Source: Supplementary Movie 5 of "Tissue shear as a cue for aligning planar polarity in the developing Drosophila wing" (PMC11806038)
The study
The authors film the wing epithelium of living Drosophila pupae and ask how tissue mechanics and cell movement relate to the planar polarity protein Frizzled (Fz) at cell junctions. They alter tissue mechanics genetically, by severing the wing hinge, or by laser cuts.

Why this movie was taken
It tests a laser manipulation in dpy-RNAi wings, in which the matrix protein Dumpy, which attaches the wing to the cuticle, is depleted. Left panel (Control): unablated region between the 2nd and 3rd longitudinal veins. Right panel (PD-shear, the authors' name for the ablated region): region between the 3rd and 4th veins, starting just after two rectangular cuts (50 × 5 µm, 70 µm apart) were made perpendicular to the proximal-distal axis. White is Fz::sfGFP. Coloured dots are tracked cells, coloured by starting row; lines are their trajectories. Proximal is left, anterior down. Clock in hours:minutes after pupal formation, 28:00 to 29:35, about 5 min per frame. The right panel is black in the last frame. No scale bar.

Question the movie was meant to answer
How do rows of cells move over time in the uncut and cut regions, and do the two differ?

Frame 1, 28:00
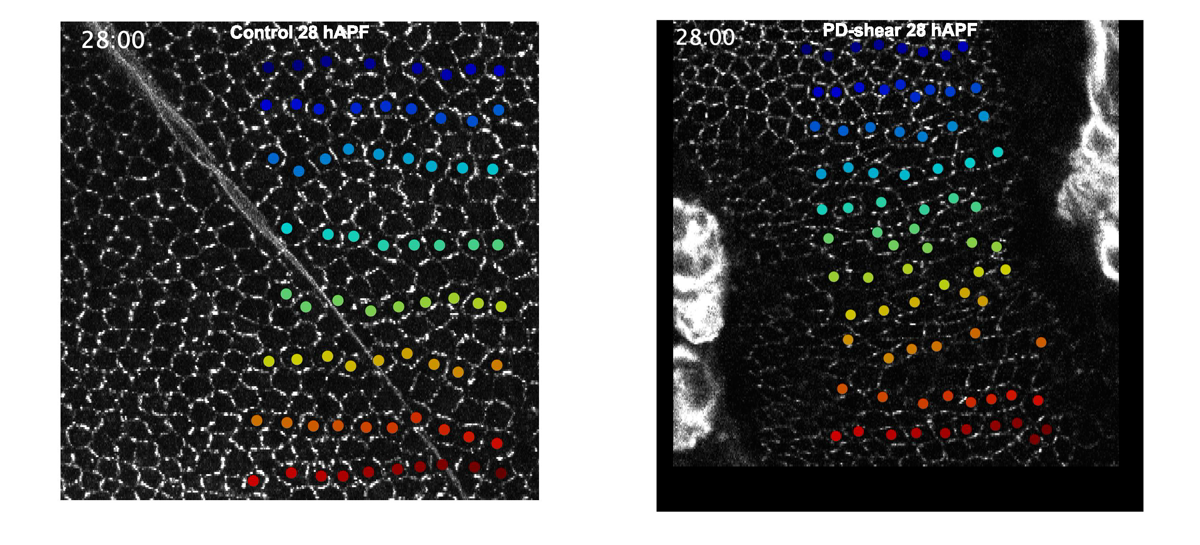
The pupal wing blade is a single-layered epithelial sheet whose cells pull on one another through apical junctions. In normal wings, hinge contraction pulls against Dumpy anchorage to the cuticle, stretching the blade along the proximal-distal axis and driving cell flow and rearrangement. Frizzled normally becomes enriched on distal cell edges, opposite Vang on the neighbour's proximal edge, and hairs later emerge distally. Depleting Dumpy weakens this anchorage, so the cuts ask whether a local mechanical disturbance can make cell rows slide relative to one another in a wing lacking much of its usual pull.

At 28:00 the uncut cells form a continuous polygonal sheet without strong shared elongation, and Fz::sfGFP lies in discontinuous clusters along their junctions. In the ablated region, bright, amorphous material, probably damaged tissue, flanks the bridge of surviving cells. The proximal damage lies more anteriorly than the distal damage, an offset that could release opposite flanks unequally and favour shear. Cells in the bridge still show junctional Fz, though it is dim toward the wounds, perhaps partly because the tissue has left the focal plane. Some middle rows already tilt posteriorly at their distal ends, but without trajectories this could reflect starting arrangement or immediate recoil; movement cannot yet be judged.

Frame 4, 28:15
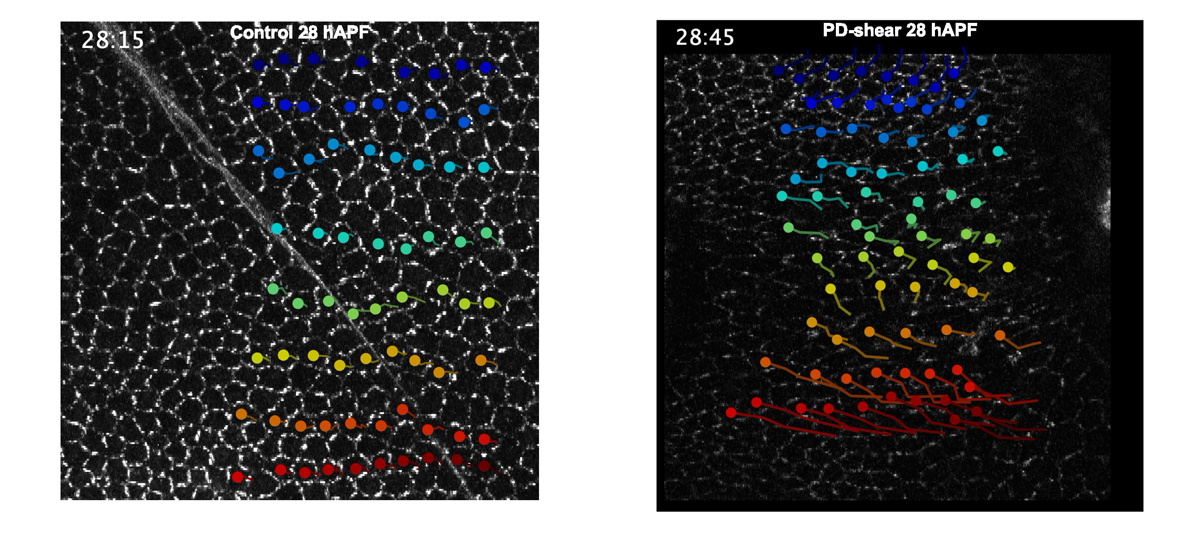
Rows of cells in the ablated region now slide past one another, while the uncut sheet moves almost as one. By the panels' own clocks, the ablated tissue has advanced 45 minutes but the control only 15, so total distances cannot be compared directly. Control cells shift about half a diameter proximally at similar speeds, leaving their rows intact. In the cut wing, the two most anterior rows flow proximally by three to four cell diameters, about half of it in the first 15 minutes, when middle and posterior rows hardly move. Distal cells in the middle rows barely advance even later, so a steep velocity gradient develops in the anterior third.

That early burst points to recoil after the cuts; partial shielding from hinge pull, with anterior tissue still connected and flowing, could sustain the rest. Damaged material at both cuts moves away from the bridge and leaves the field, as if the wounds open or debris is carried off. Some middle cells first move posteriorly and distally, then turn proximally, suggesting changing forces. Anterior and posterior rows also converge while middle rows lengthen, so the deformation is not pure shear. Fz remains junctional, but its dim, patchy signal does not establish reorientation.

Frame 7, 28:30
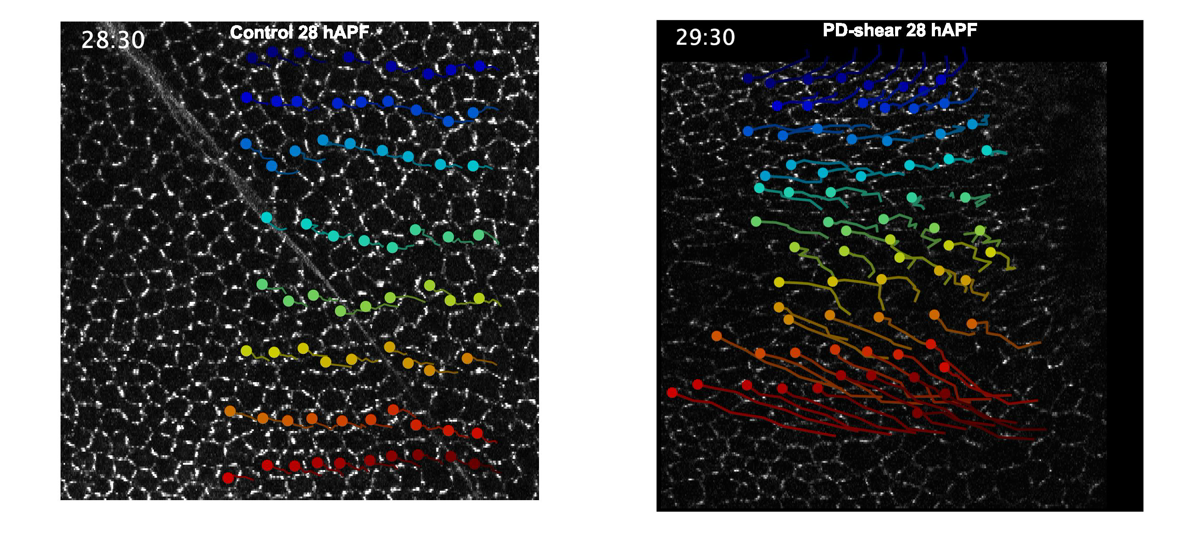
The ablated tissue keeps shearing, but its gradient is easing as the rows' speeds converge. The clock advances 45 minutes there and 15 in the control. Anterior rows still travel farthest, about two cell diameters proximally with a posterior drift, in fairly even steps that are well below their pace over the first 45 minutes. Proximal cells in some middle rows, nearly stalled before, now join the proximal flow. Their distal neighbours lag, so these rows lengthen further. This fits an early wound-driven imbalance that relaxes as tissue drag and reconnection couple the bridge to its surroundings. The distal debris has passed out of the field, so its loss says nothing about healing; faint stretched cells visible where the distal gap was dark may mean healing or only returning focus.

Many middle and posterior cells are stretched along the proximal-distal axis, while those beyond the most anterior tracked row remain rounder, so shape change absorbs some of the strain. Control rows stay coherent, drifting proximally a little under half a cell diameter. Allowing for time, anterior ablated cells outpace them and distal middle cells lag, so the cuts seem to redistribute flow, not merely block it. Fz reorientation remains unresolved.

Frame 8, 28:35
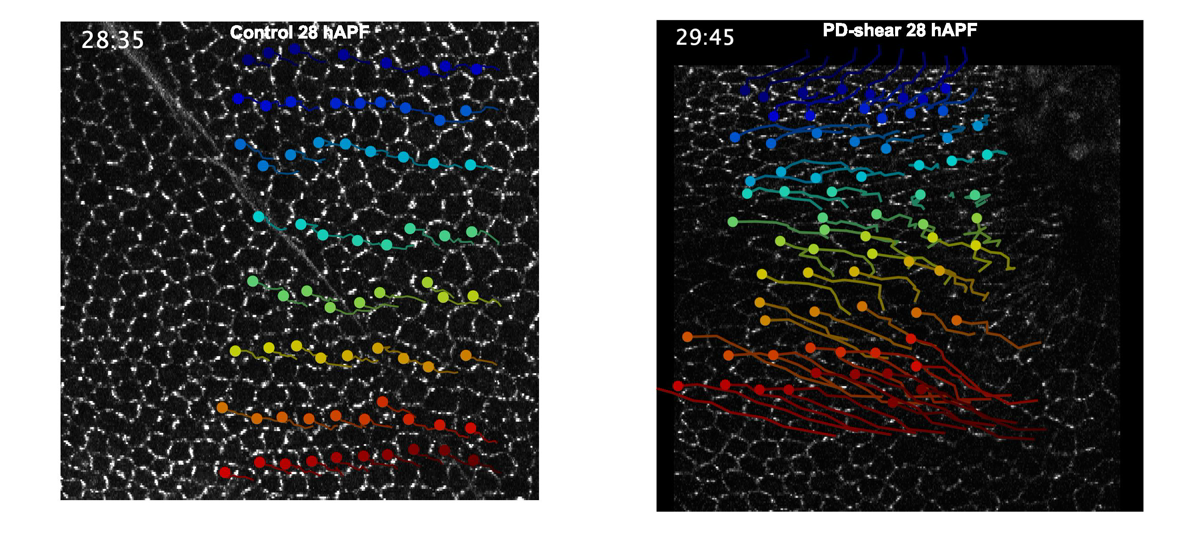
The ablated tissue keeps shearing and converging toward its middle rows. Over 15 minutes there, anterior cells move proximally by about one cell diameter, and the middle rows beside them now keep nearly the same pace. Distal cells in the posterior-middle rows instead shift slightly distally while their proximal row-mates keep flowing proximally, so those rows stretch. The gradient that had eased therefore steepens again, and its steepest part now lies among the middle rows. Image realignment could account for the distal shift, but not for the differences between cells.

The most posterior tracked rows drift anteriorly as several middle rows move posteriorly. This narrowing with lengthening suggests that cells are being drawn out along the proximal-distal axis, probably because proximal pull persists while their distal ends stay held near the wound; wound contraction could contribute.

Control rows slide proximally together, about a quarter of a cell diameter in 5 minutes. Per unit time, anterior ablated cells move roughly one and a half times as fast, so the contrast comes from faster anterior cells as well as lagging posterior-middle ones. Junctional Fz remains too patchy to establish reorientation.

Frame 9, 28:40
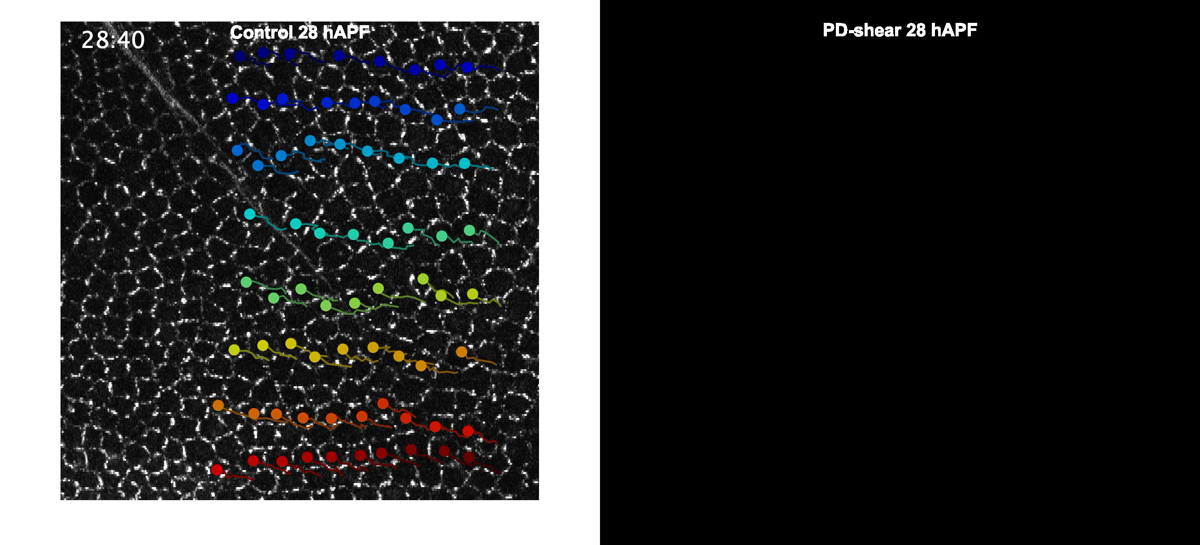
The uncut epithelium keeps flowing proximally as a mechanically connected sheet. In these five minutes its tracked cells advance only about a fifth of a cell diameter, with small cell-to-cell differences and no consistent speed gradient between rows. The step is a little shorter than the last, but too close to tracking scatter to show real slowing. Since 28:00 most control cells have moved about one and a third diameters, and their rows remain in order. Anterior rows have also drifted posteriorly about twice as far as the most posterior ones, a slight narrowing. Flow therefore persists despite Dumpy depletion, probably driven by remaining proximal pull.

The ablated recording has ended, so the blank panel says nothing about its cells. By its last image, 105 minutes in, cells of the two most anterior rows had travelled about five to seven of their starting diameters, faster on average than control, while distal cells of the posterior-middle rows had advanced less than one. The cuts thus appear to have turned nearly uniform flow into row-dependent flow, with convergence added. Control Fz remains in junctional clusters; whether shear redirects it needs quantified polarity.

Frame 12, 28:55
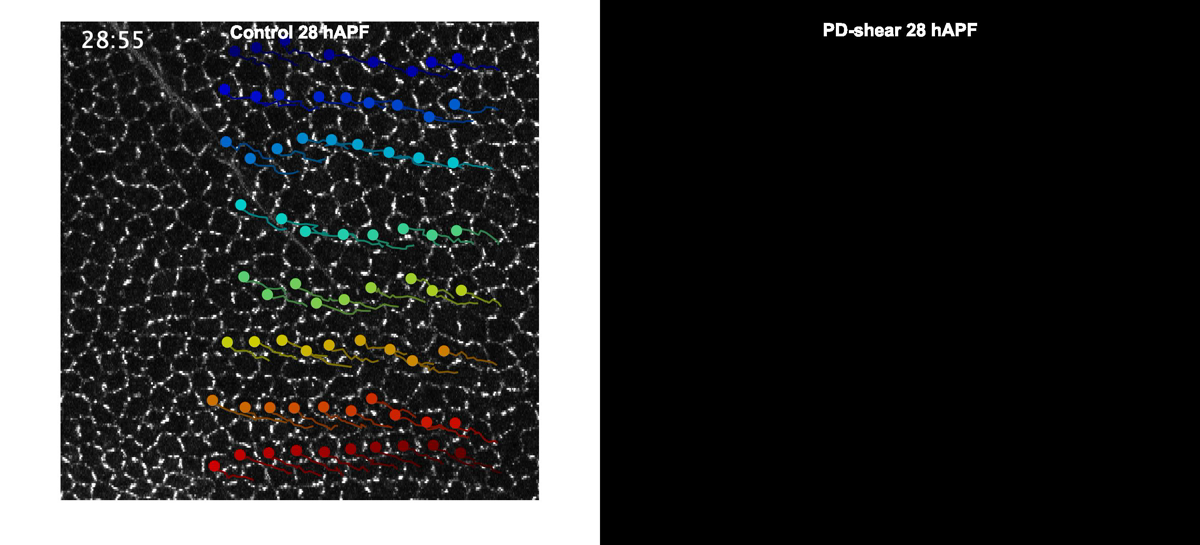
The uncut epithelium is still flowing proximally as a connected sheet, but its flow is slowing. Cells advance about a third of a diameter in 15 minutes, most of it in the first five, and many then barely move. This supports the slowing left open at 28:40. The proximal pull is probably weakening or meeting more resistance from tissue ahead, though small image shifts could alter individual steps.

All rows also drift slightly posteriorly, and no clear shear develops between them. The drift is not quite shared: since 28:00 the most anterior row has moved posteriorly about twice as far as the most posterior ones, so rows keep their order but the sheet narrows by about two percent. In several middle and anterior rows, distal cells advance somewhat more than proximal ones, shortening those rows by a few percent. That hints at mild proximal-distal compaction, the opposite of the lengthening in the ablated middle rows, but it is close to tracking scatter.

Fz::sfGFP remains in junctional clusters, with no visible reorientation. The ablated region still has no data.

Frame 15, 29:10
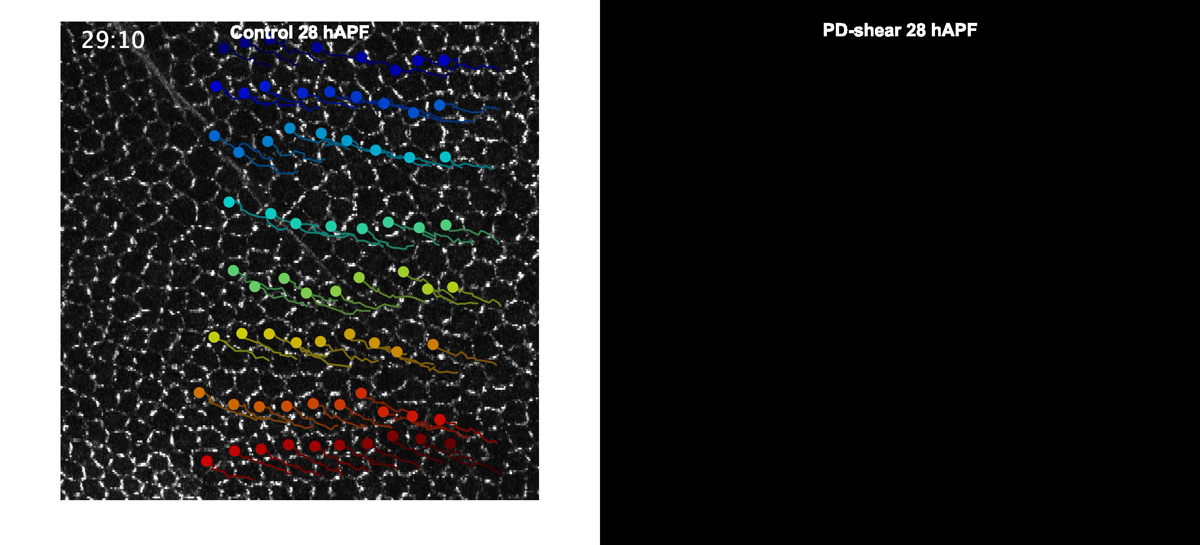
The uncut epithelium keeps flowing proximally as one connected sheet. Its cells advance a little over two fifths of a diameter in 15 minutes, more than over the previous interval, so the near-stop at 28:55 was probably a brief fluctuation or image shift. The successive steps shrink again, from about a fifth to a tenth of a diameter, so a gradual slowing remains possible. Row lengths change little and inconsistently, giving no support to the shortening suggested then.

The rows also continue their slight posterior drift, still in order but less in the two most posterior rows than in the others, so the slow narrowing goes on. The most posterior rows travel slightly farther proximally than the most anterior one, but by only about a seventh of a diameter and not in a smooth gradient. Neighbours thus appear to transmit force through intact junctions, letting remaining proximal pull move cells together with little relative sliding despite Dumpy depletion. After 70 minutes they have moved about two diameters.

Fz::sfGFP remains in junctional clusters without evident reorientation. The ablated region still has no data.

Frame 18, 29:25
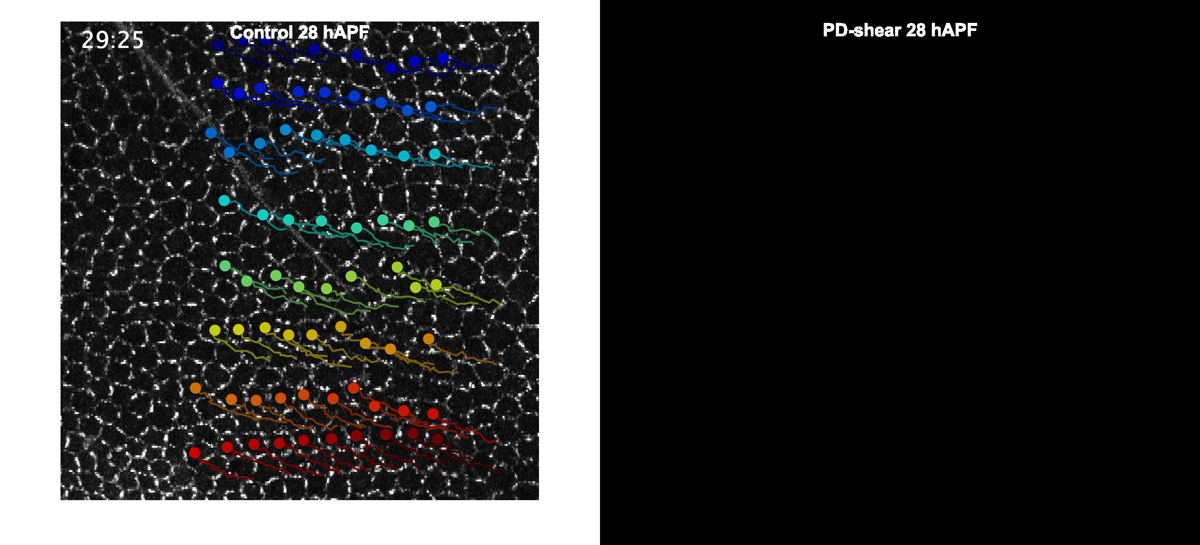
The uncut epithelium keeps flowing proximally with its rows in order, now by only about a quarter of a cell diameter in 15 minutes. That is less than over the previous interval, but flow has wavered before, so a lasting loss of proximal pull is not established. The middle and anterior rows advance somewhat more than the two most posterior ones, reversing the small difference seen at 29:10; that reversal fits transient local fluctuations better than sustained shear.

The posterior drift is now clearest in anterior rows and nearly absent in the most posterior ones, so it is not purely whole-wing displacement. It adds to the same bias seen earlier: since 28:00 the sheet has narrowed along the anterior-posterior axis by about four percent. Distal end cells in several posterior and middle rows gain on their proximal row-mates, shortening those rows by a few percent. This revives the proximal-distal compaction hint, though it remains close to tracking scatter.

After 85 minutes, control cells have moved about two and a third diameters together. Fz::sfGFP stays in junctional clusters without evident reorientation, and the ablated region still has no data.

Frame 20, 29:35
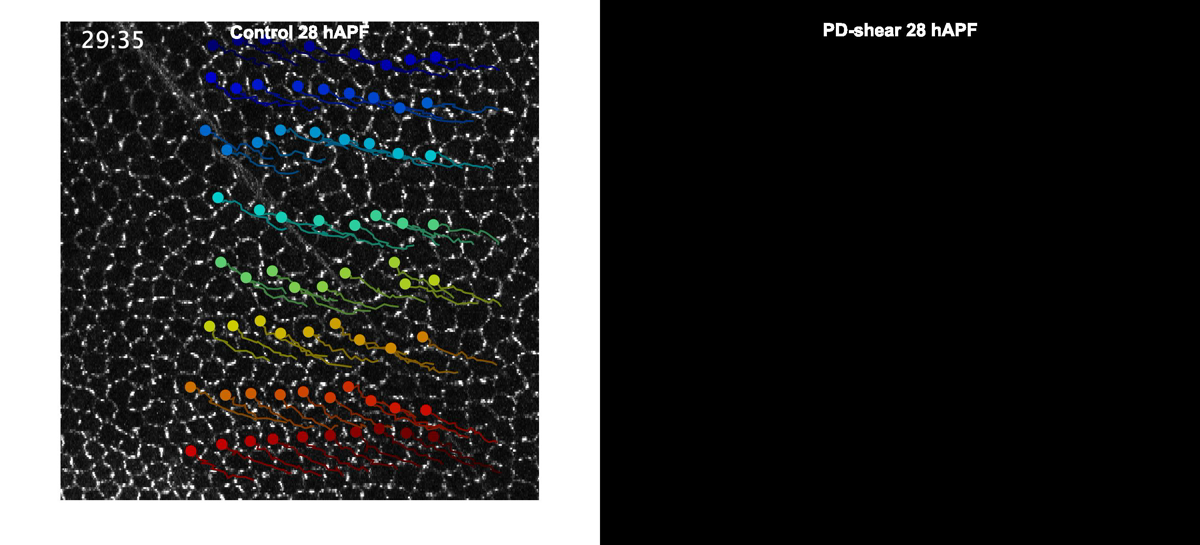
The uncut epithelium keeps flowing proximally as a connected sheet. Its cells advance about a sixth of a diameter in 10 minutes, the same slow pace as at 29:25, with averages so similar between rows that no shear appears. Over the run the flow has slowed, from about a sixth of a diameter per five minutes in the first 45 minutes to about a tenth since, so proximal pull is probably waning or resistance rising. All rows share the posterior drift in this step, but over the whole run the most anterior row has drifted about twice as far as the most posterior: the sheet has narrowed by four to five percent and shortened by perhaps two. This is a small, steady convergence.

The control has now run 95 minutes, close to the ablated recording's 105, so totals can be roughly compared. Control cells moved about two and a half diameters proximally with their rows in order. Anterior ablated cells moved about five to seven, while distal posterior-middle cells advanced less than one. Intact junctions probably spread the remaining proximal pull evenly, and the cuts made that load uneven. The regions lie between different veins, however, so regional flow could contribute. Fz::sfGFP remains in junctional clusters; these frames cannot settle whether shear reorients it.

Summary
The wing epithelium is a junction-linked sheet in which pull is shared between neighbours. In normal wings, hinge contraction against Dumpy anchorage stretches the blade (PMC4574473). Here, with Dumpy depleted, uncut cells still flowed proximally from 28:00 to 29:35, about two and a half cell diameters, slowing in the second half. Their rows stayed in order, so intact junctions probably spread the remaining pull evenly. Anterior rows drifted posteriorly about twice as far as posterior ones, narrowing the sheet by four to five percent.

The cuts apparently made this flow uneven. Anterior rows jumped proximally by about one and a half diameters in the first 15 minutes, while the other rows hardly moved. By 29:30 on the ablated clock, cells of the two most anterior rows had moved four to six diameters or more, posterior rows nearly two, and distal cells of the posterior-middle rows less than one. Middle rows lengthened and outer rows converged, so the tissue was drawn out as well as sheared. Early recoil and partial shielding from hinge pull probably caused this, though wound contraction may contribute. Fz::sfGFP stayed in junctional clusters.

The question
The movie answers clearly that the two regions moved differently. Control rows advanced together (28:00 to 29:35), row averages differing by about a third of a diameter. In the cut region, movement depended on the row: fast in the anterior third, much slower elsewhere, and least in distal cells of the posterior-middle rows. The frame pairing control 28:30 with ablated 29:30 shows the cut pattern; control 29:35 gives the fair comparison, because the ablated clock advances three times faster per frame. The ablated panel then goes blank.

The cause is only partly answered. One wing region is shown per condition, between different veins, and the same uncut recording also serves as control in Supplementary Movie 6. In that movie, cuts in the other orientation draw the bridge out along the proximal-distal axis with little sliding between its proximal-distal rows, which supports cut geometry as the source of this shear. Image alignment affects absolute displacement more than differences between rows. Whether shear reorients Fz is not answered.

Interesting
Cut tissue combines shear with convergence and extension: the tracked band narrows by about a quarter as posterior-middle rows lengthen by a third to a half. Posterior cells visibly stretch along the proximal-distal axis; whether cells also exchange neighbours is open. I am fairly sure of the deformation, not the full mechanism. Segmenting and following junctions would separate the two contributions.

Control flow slows within the movie, and other dpy-RNAi recordings from the study (Supplementary Movie 3) flow faster at 24 hours and slower at 32. The slowing may therefore be developmental, as hinge pull wanes; I am moderately sure, as each age is one recording. Laser recoil at successive ages would test it.

Control cells cross a diagonal line. The proximal cell of one posterior-middle row starts distal to it, meets it near 28:30 and is proximal by 29:35, while the line itself shifts slightly the other way. It may be a cuticle fold or other structure outside the sheet, with the epithelium sliding beneath it. The crossing is fairly clear; the line's identity is a guess. Z-stacks with a cuticle marker would test this.

Distal middle cells in the cut region follow hooked paths, some moving posteriorly or distally before turning proximally. Early recoil may give way to wound closure or renewed pull. I am moderately sure, since realignment could distort individual steps. Imaging myosin and measuring junction recoil at successive times would test it.

